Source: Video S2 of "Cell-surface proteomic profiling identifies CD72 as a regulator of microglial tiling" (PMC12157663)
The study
The authors culture mixed glia from newborn mouse brains and look for cell-surface proteins that affect microglial tiling, meaning how microglia space themselves and arrange their processes relative to neighbours. Candidate recombinant proteins are added to the cultures and microglial shape and position are measured.

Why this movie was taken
It is the treated half of a pair; Video S1 is the control (vehicle, 0.1% BSA). Mixed glia from Cx3cr1-GFP mice were grown for two days on Matrigel containing recombinant CD72 (400 ng/ml), then filmed live. GFP, shown here in grey, marks the microglia; the other glia in the culture are unlabelled. Confocal imaging, 20x objective, single panel, 46 frames about 140 s apart; the printed clock (hours:minutes:seconds) runs from 00:00:00 to 01:45:45. The frame is probably a small crop of a larger field, as used for the analysis, but the paper does not say so for this file. No scale bar is printed.

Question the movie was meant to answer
How do neighbouring microglia and their processes behave towards each other over time in the presence of recombinant CD72?

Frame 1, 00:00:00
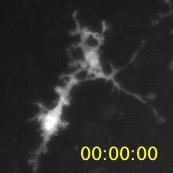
Two neighbouring microglia, the brain's resident macrophages, appear to be meeting through their processes among unlabelled glia. In Cx3cr1-GFP mice the fractalkine-receptor locus drives GFP that fills the cell, so cell bodies shine and thin branches are dim. In healthy brain, microglia keep their cell bodies apart while actin-driven processes extend and withdraw; processes that meet a neighbour's usually retract, which helps give each cell its own territory. CD72 is a membrane protein known mainly from B cells, where it binds the semaphorin Sema4D. Added as recombinant protein, it might engage or block a contact cue, but a single frame cannot show this. The test is whether touching processes withdraw, persist or overlap.

At the start, after two days with CD72, the brighter cell sends a thick, knobbly process toward its dimmer neighbour, where it splits into strands that merge with the neighbour's base. The two GFP signals cannot be separated there, so this could be contact, overlap or, less likely, cytoplasmic continuity. The dimmer cell carries lacy, probably ruffling lamellae around a gap and, on the far side, two long, slender branches, one reaching toward a process of what is probably a third microglia. Both cells are branched, polarised and apparently healthy.

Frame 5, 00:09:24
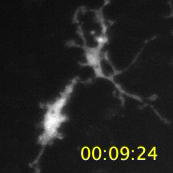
The two microglia are withdrawing from their contact while their cell bodies hold position, so the processes are being remodelled without either cell migrating away. The joining strands thin and rebuild, forming a two-stranded loop at about 4:42, then dwindle to one thread by 7:03 and a faint, possibly broken remnant by 9:24. Such stepwise loss fits repeated probing followed by retraction, probably through actin disassembly and loss of adhesion, and makes the cytoplasmic continuity considered earlier less likely. Out-of-focus strands could still touch.

The dimmer cell also loses its lacy lamellae facing the neighbour and extends two long branches from the opposite end, perhaps redirecting membrane and actin away from contact. Its slender branch lengthens until it appears to meet a process of the probable third microglia, nearly at 4:42 and clearly at 7:03; by 9:24 that process has withdrawn and the branch tip has shortened, leaving a gap. That is the touch-then-retract behaviour expected of tiling microglia, so contact-linked retraction still seems possible with CD72 present, though so few encounters cannot show whether the protein alters its frequency or timing.

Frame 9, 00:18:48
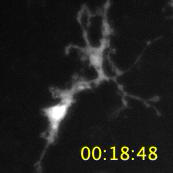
The two microglia are rebuilding their contact, so the earlier withdrawal now looks like one phase of repeated probing rather than a lasting separation. By 11:45 the brighter cell spreads curled, ruffling lamellae from its process, while a lacy ruffle appears at the dimmer cell's base. The signals join by 14:06 and remain joined at 18:48, though the bridge keeps changing shape. Rac- and Arp2/3-driven actin branching probably powers these ruffles. Touch has not triggered prompt mutual retraction here, but overlap in depth could mimic contact.

The brighter cell's body compacts and closes roughly a tenth of the distance to its neighbour's body, perhaps pulled by actomyosin along the adhering process; its brighter GFP probably reflects a thicker, rounder cell.

Elsewhere, the dimmer cell keeps both long far branches, one of which frays and by 18:48 curls toward the other, while a ruffle on its flank draws out into a hooked side branch. The third microglia's process advances toward the far branches by 14:06, then recedes without visible contact. Any CD72 effect needs comparison with the control.

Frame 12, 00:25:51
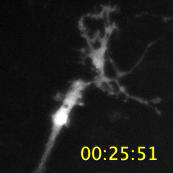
The two microglia are thinning their contact again without clearly breaking it. The brighter cell's leading process spreads into a fan at 21:09, then gathers by 25:51 into a thick, blunt column joined to the dimmer cell's base by a fine thread. Lamella collapse with a retained adhesion or membrane tether could explain this, although overlap in depth remains possible. Its body makes no clear further advance, so the idea of a pull along the bridge gains no support here.

The brighter cell's opposite process thickens by 23:30 and stays thick, so cytoplasm is probably flowing into it as the cell becomes more bipolar. A small GFP-excluding spot persists beside its body from 21:09, probably a vacuole, macropinosome or phagosome.

The dimmer cell withdraws its hooked side branch but raises a new lacy ruffle at its base, around the roots of its slender branches and thus on the side away from its neighbour, and its far branches rearrange into a loop. Its slender branch persists while the third microglia's process extends nearby without visible contact. Remodelling is therefore local to each branch, with no uniform avoidance response.

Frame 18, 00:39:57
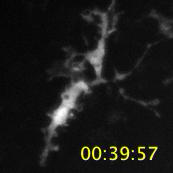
The two microglia are widening their contact zone, with the brighter cell keeping its leading process against the neighbour while drawing in its opposite one. That process pulls its tip back slightly by 32:54-35:15, then holds there as it turns knobbly and buds side branches, so its earlier thickening may have been the start of retraction rather than the cytoplasmic filling I proposed. Actomyosin contraction could drive this. The GFP-excluding compartment moves from beside the body toward the leading end, perhaps by motor transport or cytoplasmic flow.

The dimmer cell briefly sends out a lateral branch at 30:33, then builds looped ruffles facing the neighbour's tip. By 35:15 these form a second apparent bridge beside the persistent basal one, so touch again provokes no lasting withdrawal, although overlap in depth remains possible.

The dimmer cell's two slender branches barely move, but by 39:57 their roots fade. They may be thinning, leaving focus or severing. The third microglia advances a ruffled process that appears to meet the upper branch's tip at 35:15; a gap has opened again by 37:36, and the broader lamella it raises at 39:57 stops close by without clear contact.

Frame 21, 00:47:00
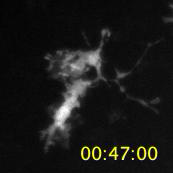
The dimmer microglia is repolarising, dismantling its far arbor while building a broad ruffled lamella from the side nearest its neighbour. The far process loses side branches first, thins by 44:39, then collapses within one frame interval to a short, curled stub. Actomyosin contraction after loss of adhesion could explain that abrupt step. The lamella grows steadily over the same minutes, probably through Rac- and Arp2/3-driven actin assembly, so freed membrane and actin may be reused there. This reverses the earlier shift away from contact.

The brighter cell keeps its blunt leading process against the lamella's edge, while the basal bridge thins to a faint thread and persists. Its opposite process shortens further and frays into ruffles. Contact thus coexists with growth toward the neighbour, although overlap in depth remains possible.

The slender branches rejoin the dimmer cell through a fine thread by 44:39, making the severing I considered unlikely. The third microglia withdraws its process without clear contact.

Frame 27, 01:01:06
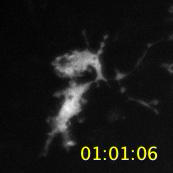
The two microglia are loosening one contact while breaking and remaking another, so the persistence of touch now looks like repeated renewal. The dimmer cell's lamella stops advancing and compacts from a ragged sheet into a rounded, thick-rimmed lobe. From 54:03 a gap separates most of it from the brighter cell, probably as actin assembly slows and the edge folds inward.

The brighter cell's body meanwhile moves nearer, closing roughly 15% of the spacing by 54:03 and holding there to 58:45, so loss of lamellar contact does not push the bodies apart. Its leading process joins the neighbour's base broadly at 49:21, appears to withdraw by 56:24, then returns as a taper by 58:45. Withdrawal lasts only minutes here, although strands out of focus may have kept touching. Its frayed rear resolves into two processes, and the GFP-excluding compartment stays near the leading end.

The dimmer cell's curled stub swells into a ruffled protrusion at 51:42, then shrinks to a thin, beaded process. Its upper slender branch extends faintly toward the probable third microglia's process at 1:01:06, a possible contact seen in one frame. The lower branch's connection fades again, leaving severing unresolved.

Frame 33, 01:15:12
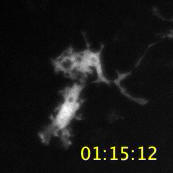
The two microglia are moving their contact from the dimmer cell's base to its lobe. The brighter cell's broad taper to that base breaks into faint ruffles, leaves a fine thread at 1:08:09 and 1:10:30, and is no longer clearly joined by 1:15:12. Meanwhile, a dim veil fills the gap below the lobe, so thin lamellae probably keep the cells touching as the thicker link withdraws, though overlap in depth remains possible. The lobe keeps a large GFP-poor space, perhaps a folded ruffle or macropinosome.

The brighter cell draws its long rear process into a ruffled fan by 1:08:09, which then splits into two lobes, suggesting retraction coupled to local actin assembly.

The dimmer cell pushes a stubby process from its base toward the slender branches at 1:08:09-1:10:30. By 1:12:51 the stub is gone and the lower branch has a thick, continuous connection to the upper one, so cytoplasm may have refilled its thinned neck, making severing unlikely; its forked tip becomes blunt. The upper branch loses its possible contact with the third microglia, then appears to meet a returning process at 1:12:51 and 1:15:12, another case of renewed probing.

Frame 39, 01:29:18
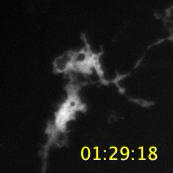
The two microglia are joining again across a broad zone, so this contact is being kept up by turnover of its membranes. From 1:17:33 the brighter cell's leading process flattens into a dim fan against ruffles under its neighbour's lobe and regains a thread to the base. By 1:29:18 the fan has narrowed to a neck and the thread is faint. Actin-driven spreading followed by contraction probably explains this, though overlap in depth could still mimic touch.

The brighter cell also merges its rear lobes into one process by 1:22:15, which then lengthens beyond the field. It therefore re-extends away from its neighbour while keeping contact, with its GFP-excluding compartment still at the front.

The dimmer cell's GFP-poor space loses its clear outline among ruffles at 1:17:33-1:19:54, then is enclosed again, larger and thin-rimmed, by 1:22:15, which fits a looped ruffle or a newly closing macropinosome. A second, smaller space is distinct nearer the body by 1:26:57. Its lower branch thins between a bead and the tip, leaving severing open again. Its upper branch parts from the third microglia at 1:17:33, then appears to meet it again from 1:22:15 to 1:29:18 as that cell ruffles nearby.

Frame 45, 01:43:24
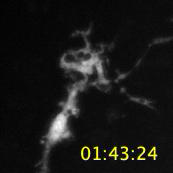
The brighter microglia is shifting its cell body away from its neighbour without giving up the contact, so body position and process contact are partly uncoupled here. Its body slides toward the rear process, widening the spacing between bodies by about a fifth, with the GFP-excluding compartment following, while the leading process lengthens into a slim neck. Actomyosin pulling toward the rear, against an adhesion held at the front, could explain this. The front keeps changing partners: it tapers to the neighbour's base at 1:34:00, forks with a stronger basal thread by 1:38:42, loses that thread by 1:41:03, then joins the dimmer cell through a narrow, curved strand. Overlap in depth remains possible.

The dimmer cell draws in its lobe as the large GFP-poor space shrinks within a thicker rim and the smaller space beside it divides in two by about 1:36:21, fitting maturing macropinosomes or refolding ruffles. By 1:43:24 it raises a forked branch on its far side. Its upper slender branch meets a bright process of the third microglia at 1:31:39, stands apart from it at 1:34:00 and 1:36:21, then appears to meet it again from 1:38:42; both slender branches now look detached at their roots, which may be thinning or severing.

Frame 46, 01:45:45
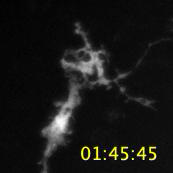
The two microglia end the movie still apparently joined, with the brighter cell rebuilding a broad contact within one frame interval. Its slim neck and curved strand give way to a wider, dimmer process that fans into a veil beneath the neighbour's lobe, while the knob beside the neck is lost, perhaps absorbed into it. Actin-driven spreading probably explains this, though overlap in depth remains possible. The body's rearward slide pauses as its rear flank spreads into ruffles, and the GFP-excluding compartment stays at the front.

The dimmer cell reduces its new fork to one beaded branch, and its lobe's outer rim fades, perhaps by thinning. Both slender branches regain continuous roots, so the detachment I raised last time was probably thinning or focus. The upper branch continues only as a thread where the third microglia's thicker process lay, so that process may have withdrawn.

With CD72 present, this pair repeatedly retracts and renews contact. The pair in the matching control movie also touches repeatedly, but its processes are apart or barely linked far more often. One pair per condition cannot show that CD72 causes the difference.

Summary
Microglia space themselves by holding their cell bodies apart while actin-rich processes probe their surroundings. Here two GFP-filled neighbours, after two days with CD72, repeatedly loosened and rebuilt an apparent contact. Their strands dwindled to a faint, possibly broken remnant by 9:24, rejoined by 14:06, thinned to a thread at 25:51 and widened by 35:15-39:57. Around 44:39-47:00 the dimmer cell collapsed its far arbor while spreading a ruffled lamella on the side nearest its neighbour. That lamella compacted into a lobe by about 1:01:06, and contact shifted from the cell's base toward the lobe by 1:15:12. The brighter cell drew in its rear process, mostly between 39:57 and 47:00, regrew it by 1:29:18, then slid its body rearward by 1:43:24 while its leading process stayed apparently joined, and re-fanned it at 1:45:45. The bodies stayed separate: they drew together by about a third by 54:03-58:45, then moved apart again to near their starting spacing. Branched-actin protrusion and actomyosin retraction probably drive this, but neither was labelled.

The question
Partly. With CD72 present, this pair neither avoided each other lastingly nor merged. Individual strands withdrew for minutes and were replaced, keeping apparent contact in nearly every frame while the cell bodies approached and receded. The frames at 9:24 and 14:06 show near-separation and rejoining; 25:51, 47:00, 1:29:18 and 1:45:45 show contact persisting in changing forms. The dimmer cell's upper branch behaved differently toward a probable third microglia: they appeared to meet at 7:03, 35:15, 1:12:51-1:15:12, 1:22:15-1:31:39 and 1:38:42-1:43:24, with visible gaps between these meetings. So lasting and brief contacts coexist in one cell. In the matching control movie, the pair also touched repeatedly, but its link fell to a very faint level or broke in about half the frames, against one frame here. This fits longer contact with CD72, yet it is one pair per condition and the cells differ in shape. Overlap in depth could mimic touch. Many pairs must be compared for contact duration, retraction delay and body spacing.

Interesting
1. The dimmer cell's upper slender branch returns its tip to nearly the same place after each meeting with the third microglia, and both slender branches keep nearly the same course while lamellae nearby turn over within minutes. The branch may mark a held border between territories, perhaps supported by microtubules or anchored to unlabelled glia. I am confident of the stability, less so of the cause, and faint roots (39:57, 1:43:24) leave the branches' continuity uncertain. Live tubulin labelling, low-dose nocodazole and membrane-labelled glia would test this.

2. The dimmer cell's arbor collapses as its opposite lamella grows (44:39-47:00). Membrane tension or a shared actin pool may couple the two. The timing is clear but seen once, so coupling is a guess. Local laser severing of a process, with a tension probe or Arp2/3 inhibition, could test it.

3. Both cells carry GFP-excluding spaces: a small one in the brighter cell from 21:09, a large one in the dimmer cell's lobe from about 1:01:06, and a second there by 1:26:57 that divides by 1:36:21. They could be macropinosomes, phagosomes or vacuoles; the large one, which loses and regains its outline around 1:17:33-1:22:15, could also be a folded ruffle. My confidence in their identity is low. Fluorescent dextran, a membrane dye and z-stacks, with and without CD72, would distinguish these.

